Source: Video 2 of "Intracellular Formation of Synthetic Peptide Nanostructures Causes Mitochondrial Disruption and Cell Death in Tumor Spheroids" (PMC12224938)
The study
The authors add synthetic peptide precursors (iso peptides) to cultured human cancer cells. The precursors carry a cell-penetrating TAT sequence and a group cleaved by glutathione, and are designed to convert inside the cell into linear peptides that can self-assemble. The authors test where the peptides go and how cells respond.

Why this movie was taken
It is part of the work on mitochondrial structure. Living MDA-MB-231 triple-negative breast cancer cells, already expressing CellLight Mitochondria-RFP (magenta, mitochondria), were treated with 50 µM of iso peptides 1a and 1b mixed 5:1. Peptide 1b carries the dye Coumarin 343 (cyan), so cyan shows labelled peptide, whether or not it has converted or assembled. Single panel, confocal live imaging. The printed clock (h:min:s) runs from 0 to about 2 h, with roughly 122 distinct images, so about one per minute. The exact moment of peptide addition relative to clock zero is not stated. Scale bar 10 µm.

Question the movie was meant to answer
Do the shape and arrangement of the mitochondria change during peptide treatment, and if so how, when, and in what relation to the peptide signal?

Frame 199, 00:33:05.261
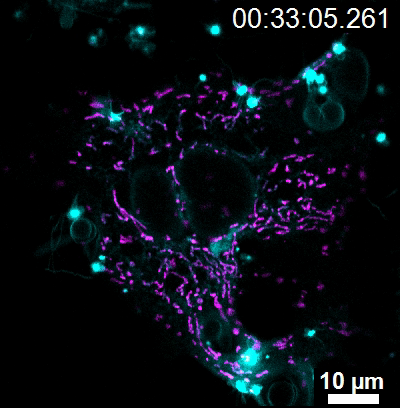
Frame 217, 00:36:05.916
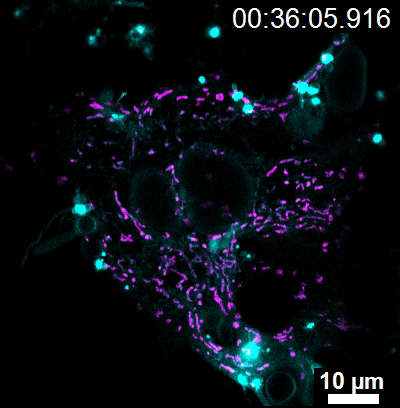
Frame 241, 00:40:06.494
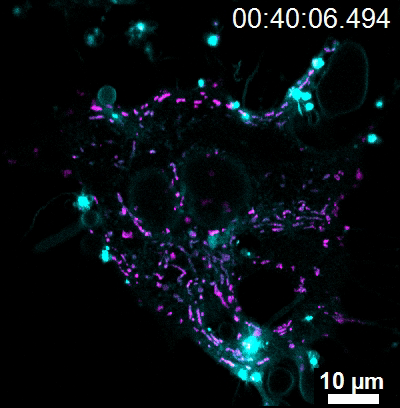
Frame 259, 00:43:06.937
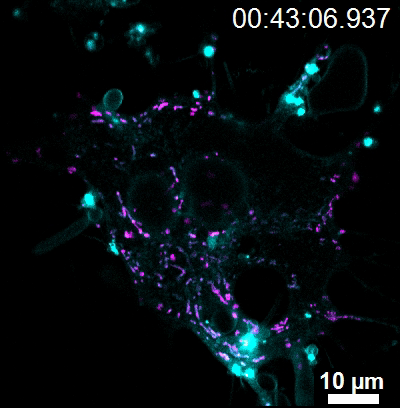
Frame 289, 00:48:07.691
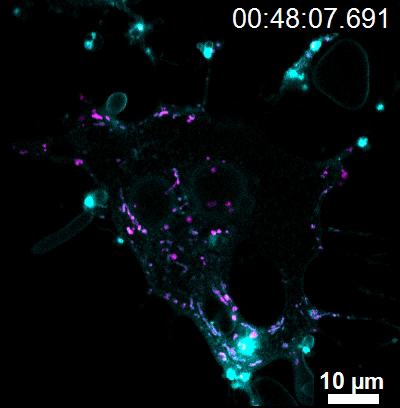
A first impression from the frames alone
Single mitochondria switch from RFP-rich to peptide-rich one after another, while neighbours are spared. Frames: between about 33 and 51 min many thin rods lose Mitochondria-RFP but stay outlined by peptide. Mitochondria in the nuclear cleft, along the smaller lobe and in margin remnants stay bright in RFP. Established knowledge: focus loss should dim both labels, and uniform bleaching should not spare particular mitochondria under the same scan. Inference: each mitochondrion may cross its own threshold, by leak of matrix protein through opened membranes, degradation, or quenching of RFP by peptide or pH change. Persisting thin peptide-marked outlines without swelling would be unusual for a classical permeability transition.

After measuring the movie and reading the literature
Red marker fades before peptide; cause unproven
In one peptide-treated cancer cell, 170 of 200 followed mitochondrial spots lost half of their red marker, usually minutes before any loss of peptide signal, but this happened as the rounding cell moved through a single thin optical slice, so selective loss of mitochondrial contents is not shown.

The tests that would decide the cause, a z-stack, a bead calibration and a second matrix marker, are not available. What follows is one cell in one movie.

The dimming is real. Of 200 mitochondrial spots followed from 33 minutes, 170 lost half of their RFP, at a time when median peptide was still slightly above its starting value. Mitochondria of the nuclear cleft, left lobe and right margin (8, 9 and 9 spots) stayed bright longer.

Two parts of the description need narrowing. In 118 of the 170, peptide also fell by half, a median of 4 minutes later; 52 kept it until about 55 minutes. In the side extension both signals were gone by 45 minutes. Nor is the loss independent: neighbours go together, r = 0.72, as either an optical or a biological wave would give.

During these minutes the cell rounds. The nuclear section shrinks and leaves the plane, and blurred magenta puncta within its outline sharpen and brighten. Three of 12 spots seeded there rise clearly, red before peptide in each. Mitochondria are therefore changing depth. If the peptide and RFP channels weight different depths, those arriving and those leaving would show these orders. Such shifts are measured for another Leica glycerol lens (PMC8703134); here the offset is inferred. Late peptide loading could also make newcomers look red.

Late in the movie bright RFP mitochondria are present at the 33-minute level, although these may never have lost it. One rod seen mainly in peptide regains nearly five-fold RFP. Stricter linking found no further cases: 0 rises in 43 tracks.

Several results go against the optical reading. RFP profiles do not broaden as they dim, and the channels fluctuate together before the event. The 52 peptide-keeping spots are what real RFP loss predicts, as is a weak tendency for peptide-rich mitochondria to go first. In Video 3 MitoTracker fades in a cell that stays spread, but that dye responds to membrane potential and its lifetime change is already reported.

The paper reports fragmentation by 30 minutes; Fig S26 prints this cell at 40-70 minutes without discussing RFP loss. The nearest result, PMC6120664, shows a matrix protein leaving some mitochondria at staggered times after another trigger.

Verdict: RFP dims before peptide; selective switching of single mitochondria is not demonstrated. Movement through a depth-offset slice, with clipping and loading, is most likely (about 55%); real RFP loss remains possible (about 28%).

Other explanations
1. Real RFP loss (leak, degradation, quenching) in individual mitochondria, alone or with movement: about 28%. For: RFP falls while peptide is above reference; 52 of 170 spots keep peptide; no defocus broadening; higher peptide/RFP goes slightly earlier (rho -0.28); respiration collapses within 30 min; Video 3 dye loss in a spread cell. Against: 118 of 170 also lose peptide soon; mitochondria demonstrably change depth at this time; one rod regains RFP.
2. Display clipping of dim RFP with ordinary common dimming: about 10%. For: more than 70% of red pixels are zero. Against: median peptide is still above its reference when RFP is 0.40.
3. Peptide loading as sole cause: about 5%. It raises the ratio in spared sets but does not explain RFP fall.
4. Photobleaching: about 2%. Left-lobe and late mitochondria are as bright as at 33 min.

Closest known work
Nearest: PMC6120664 (opened in passages). After outer-membrane permeabilisation under caspase inhibition, matrix TFAM-mClover leaves some mitochondria and not others, 10-100 min later. Same: staggered, selective matrix-protein release in a dying cell. Different: drug trigger, nucleoid protein, outer-membrane label. New here would only be the same behaviour with a peptide-assembly trigger and peptide label, which is not established.
PMC12224938 (source, opened): fragmentation and respiration loss, no RFP switch.
PMC8703134 (opened in passages): axial chromatic shifts, including a Leica 63x glycerol lens; different lens and cleared samples, so it shows plausibility only.
PMC5479829 (abstract only): peptide amphiphile assembling in mitochondria causes dysfunction.
PMC8664541 (abstract only): review of mitochondria-targeted peptide assembly.

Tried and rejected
Width test for defocus: no RFP broadening; counts against simple defocus. Focus-fluctuation test: channels positively correlated, 0.38-0.68; does not favour a large offset. Strict late linking: 0 rises, 1 fall in 43 tracks, and 1 mixed rise under the nucleus (RFP 37 -> 94, peptide 34 -> 54); no support for an order of entry from this test. Looser linking: 29 tracks, 6 recoveries and 7 losses; only 1 recovery checked by eye, others may be swaps. Detached remnants as fixed-depth controls: signals lost or variable, so not used. Fraction of spots with RFP < 20 rose 0.28 -> 0.57 (33 to 49 min) and was 0.39-0.44 at 112-120 min; this could mean persistent RFP-poor mitochondria, but includes non-mitochondrial peptide specks. Late 90th-percentile RFP dipped to 74-126 at 72-88 min before recovering. Saturation is below 0.1% of pixels.

